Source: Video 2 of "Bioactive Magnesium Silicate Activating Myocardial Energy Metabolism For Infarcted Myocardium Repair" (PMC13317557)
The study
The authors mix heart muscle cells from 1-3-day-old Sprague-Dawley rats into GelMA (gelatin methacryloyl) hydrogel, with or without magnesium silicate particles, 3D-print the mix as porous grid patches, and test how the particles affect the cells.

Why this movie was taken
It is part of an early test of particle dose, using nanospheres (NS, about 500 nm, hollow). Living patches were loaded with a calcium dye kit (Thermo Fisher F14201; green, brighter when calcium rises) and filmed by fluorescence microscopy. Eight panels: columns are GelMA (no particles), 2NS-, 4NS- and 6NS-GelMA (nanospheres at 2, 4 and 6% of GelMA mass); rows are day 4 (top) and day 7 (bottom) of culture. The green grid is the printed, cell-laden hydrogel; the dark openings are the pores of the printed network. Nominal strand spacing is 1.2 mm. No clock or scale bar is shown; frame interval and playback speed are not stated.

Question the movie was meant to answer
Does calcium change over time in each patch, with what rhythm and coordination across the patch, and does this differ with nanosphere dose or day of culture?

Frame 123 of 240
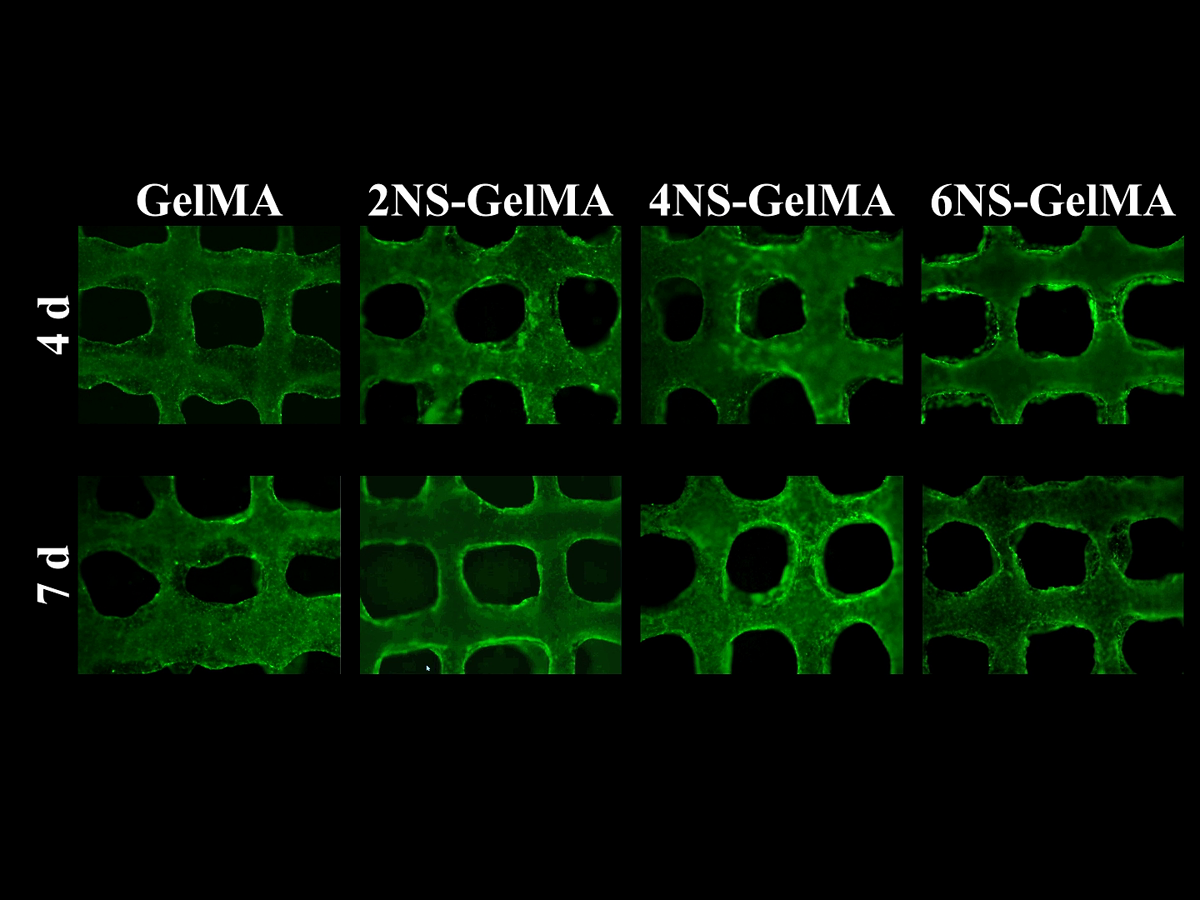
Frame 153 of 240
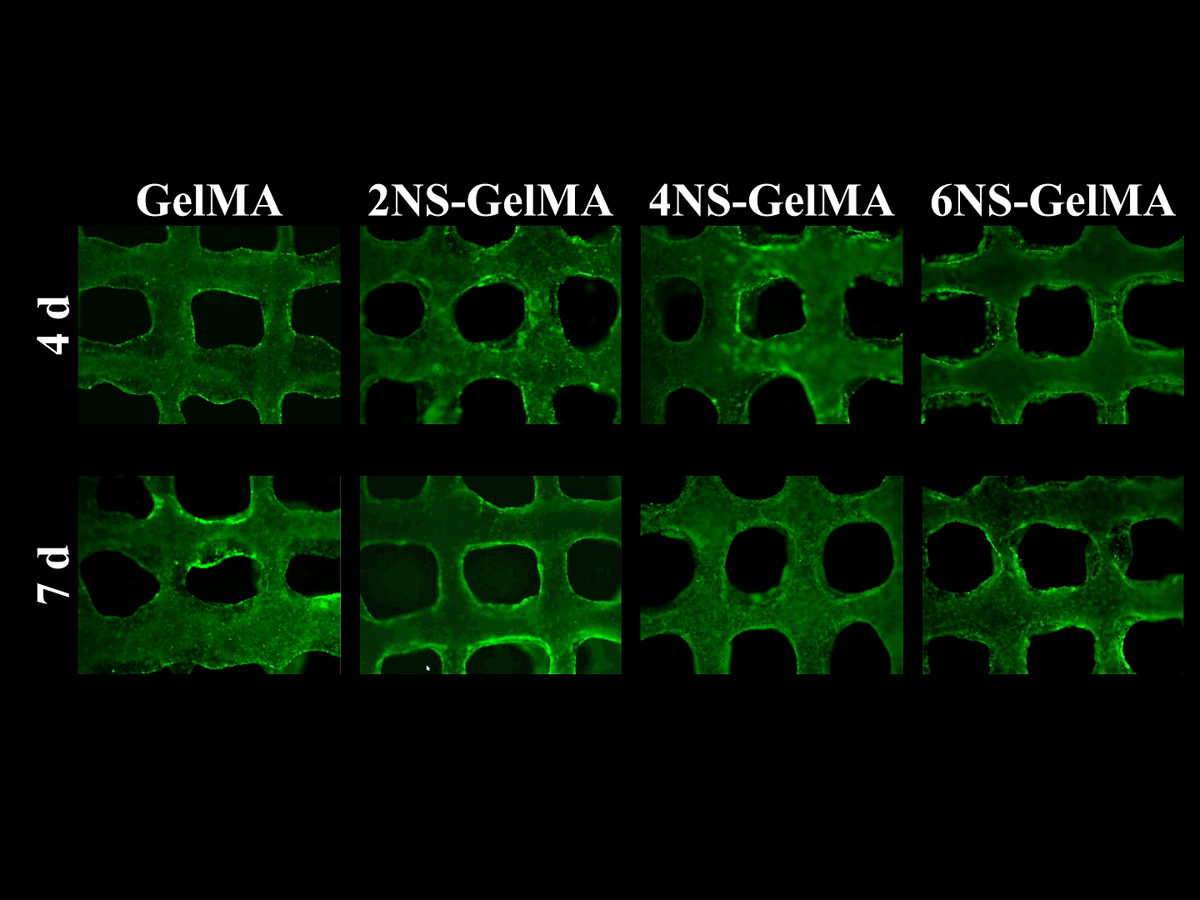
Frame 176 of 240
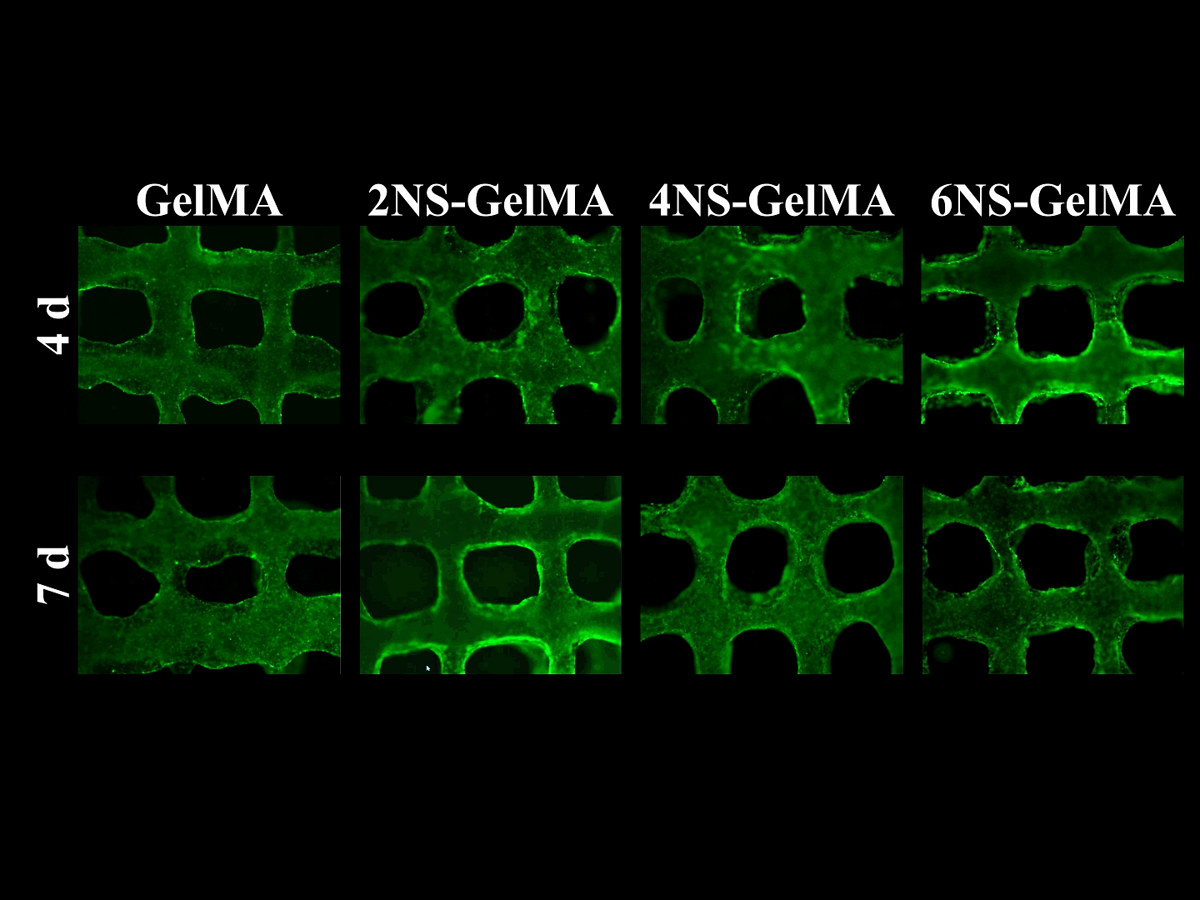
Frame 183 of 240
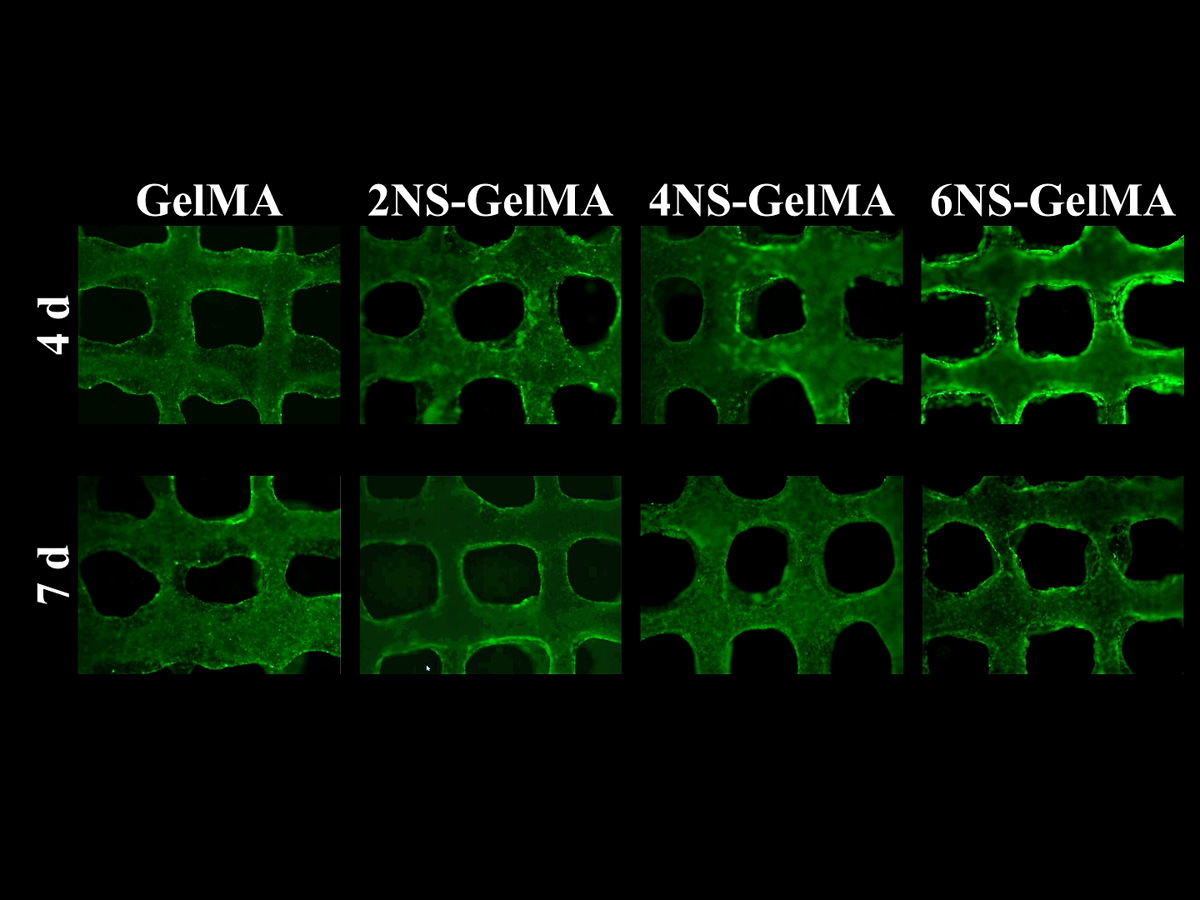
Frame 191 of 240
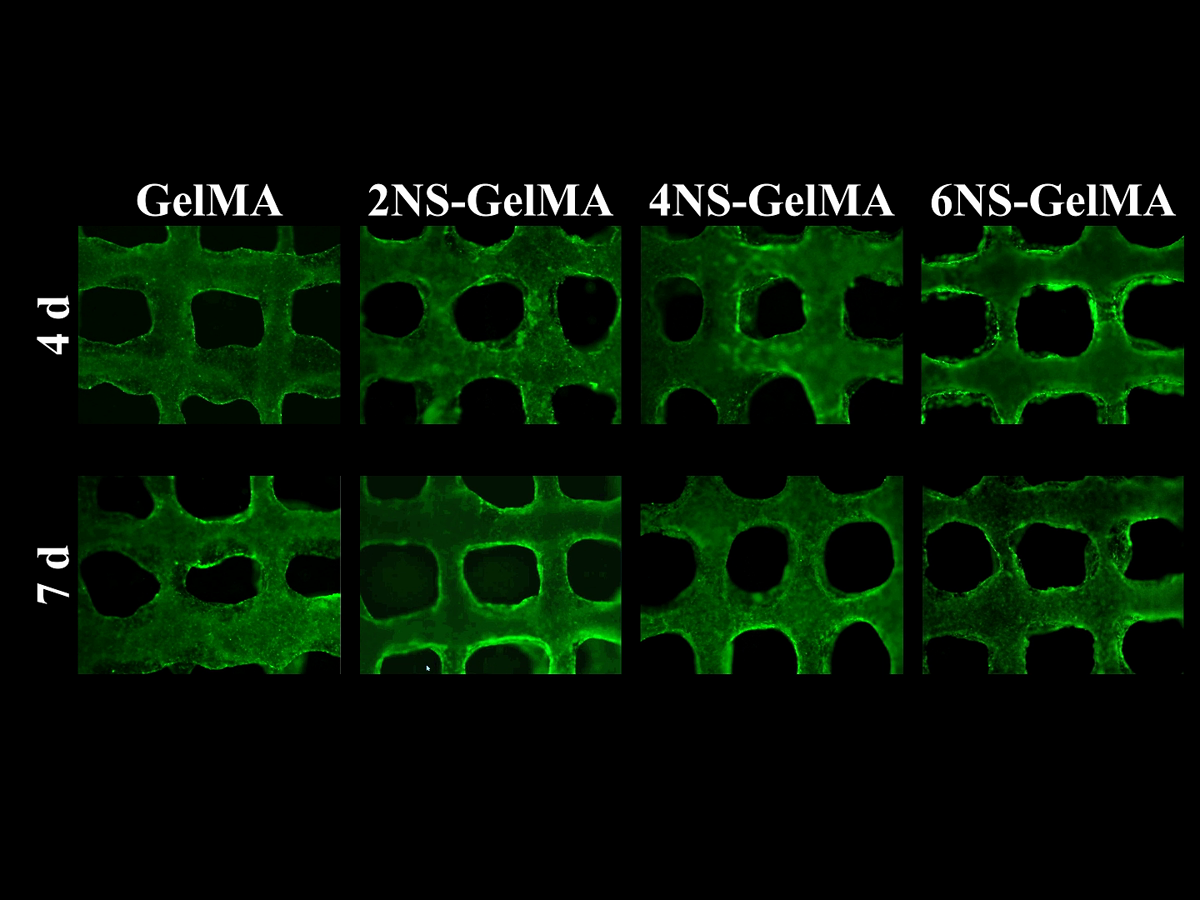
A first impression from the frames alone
The central rim fires in close pairs, and the second beat may be an echo from another route. Seen: the upper pore margin fires (183), the central rim follows (191), and the rim fires again at about 199 together with the lower edge and a side-pore margin. The notes record an extra central firing soon after the first around 153, and the rim is still bright at 158. Inference: excitation may enter from above, travel by a slower path and return to recovered cells, giving an echo beat. Alternatively, two pacemaker-like groups with different periods could both drive the rim. Known: partly coupled cardiac cultures can support reflected and re-entrant beats.

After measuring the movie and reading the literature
Paired calcium beats that follow paired upper beats
In one particle-free heart patch, tissue above a central pore twice lit up in a close pair of beats about a quarter of a second apart, and both times the tissue further up had also fired twice just before, so a simple echo running back from the lower edge is not supported, though the cause of the pairs is unknown.

Two limits come first. Figure S3, which plots this experiment, could not be opened, and cutting a route or imaging above the field, which would settle the cause, cannot be done on a movie.

The particle-free day-7 patch does not beat as one unit: upper network, left margin and lower edge light up at different times. The upper rim of the central pore fires nine times, and 2 of 8 intervals are close, 124/130 and 187/194. Between the beats of each pair the signal falls and then rises over 95-96% of rim pixels. Frames are not repeated and panels do not flash together. The first reader was right about close pairs but misplaced them: 153 is single, 191/199 is really 187/194, and 124/130 was missed.

The lower-edge echo is not supported. The upper struts fire twice as well, at 120/128 and 182/190, and come before the rim in 2 of 2 second beats. Over all beats, strut firing precedes the rim by 0-6 frames in 9 of 9, strictly in 8 (exploratory p=0.004); lower edge and left margin do so in 3 and 2 of 9. The lower edge fires after, or in the same step as, the second rim beat. Direction is not reversed. The second strut wave is weaker and patchier, as expected of a premature beat.

Several results count against a simple relay from above. The pore's lower rim also precedes the upper rim more than chance, 4 of 9 (p=0.046), by two frames in both second beats, so a turn round the pore remains possible. One wave (56 to 71) arrives by left and lower edge. One of 10 strut beats does not reach the rim. The left region fires just before 194. Map correlations within pairs are no higher than between other beats. The delays, 6 and 7 frames, match within sampling, and the lower edge is not independently periodic, so the reader's own refuters are not met. Sampling of 2-5 frames blurs all of this.

The seen part is therefore paired firing of upper network and rim in one patch. Whether a loop, a second pacemaker or something else makes the pairs is untested. If the movie lasts 10 s, inferred from Video 6 and Figure 4, the interval is 0.25-0.3 s, like the 255 ms re-entry in flat rat cultures of PMC4452796. A 2IR patch shows looser short intervals, visible in Figure 4. The paper calls these patches synchronous and rhythmic and does not mention pairs in the passages read. This is a real, ordinary irregularity of weakly coupled heart cells.

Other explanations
Route into the rim for the second beats:
1. Return from the lower edge or lower rim (the reader's echo): about 20%. For: the lower rim fires at 128 and 192, 2 frames before the rim in 2 of 2 pairs, and not at 86 or 153; delays of 6 and 7 frames are equal within sampling; the lower edge does not keep an independent regular period (intervals 39, 31, 38, 61, 34), so neither of the reader's refuters is met. Against: the lower edge itself fires after the rim in pair one (133) and in the same step in pair two; struts have refired no later than the lower rim in both; direction is not reversed; the lower-rim region is small and dim.
2. Entry from the left: about 10%; left fires before the second beat in 1 of 2 pairs (192), after it in the other (134-140).
3. Display artefact: about 3%; no repeats found.
What makes the upper struts fire twice (separate question, all untested):
a. Re-entry in a loop, in or out of view: about 35%. The interval is like the 255 ms re-entry of PMC4452796; no closed circuit is seen.
b. A second pacemaker or irregular focus above or beside the field: about 40%. Left and lower margins have their own trains, and one wave (56 to 71) enters from them.
c. Early after-activity in cells: about 10%; the second activation is regional and ordered.
d. Other: the rest.

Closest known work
Nearest, opened (passages): PMC4452796, calcium mapping of neonatal rat cardiomyocyte monolayers: mostly ectopic foci, some spontaneous re-entry with a 255 ms period. Same: cell type, signal, similar interval. Differs: flat monolayer, sustained re-entry. What is left as new: two close beat pairs beside a pore in one printed patch, without a shown mechanism.
Opened (passages): PMC7070090, human iPSC heart-cell rings with circulating waves at about 2-4 Hz. Same: tissue round a hole. Differs: sustained, isolated ring.
Not opened: PMC21500, Bursting calcium rotors in cultured cardiac myocyte monolayers (unavailable), possibly a closer precedent. PMC4829862, abstract opening only.
PMC13317557 (source), Figure 4: close peaks in 2IR.

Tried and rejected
Repeated or looped frames (none). Common frame update across panels (none). Reversed direction in the second beat (not found, coarse sampling). Lower edge as driver (3 of 9, not above chance); lower rim as predictor came out weakly positive (4 of 9, p=0.046) and is kept as evidence against my reading. Fixed delay: 6 and 7 frames, n=2, undecided; 71/86 is 15 frames with unrelated activation order. A first event detector split staircase rises into false pairs; replaced by peaks needing a real fall, which still finds both visible pairs (reported as 124/132 and 189/194 because it marks peaks, not onsets). First ROI script failed on indexing and was rerun.

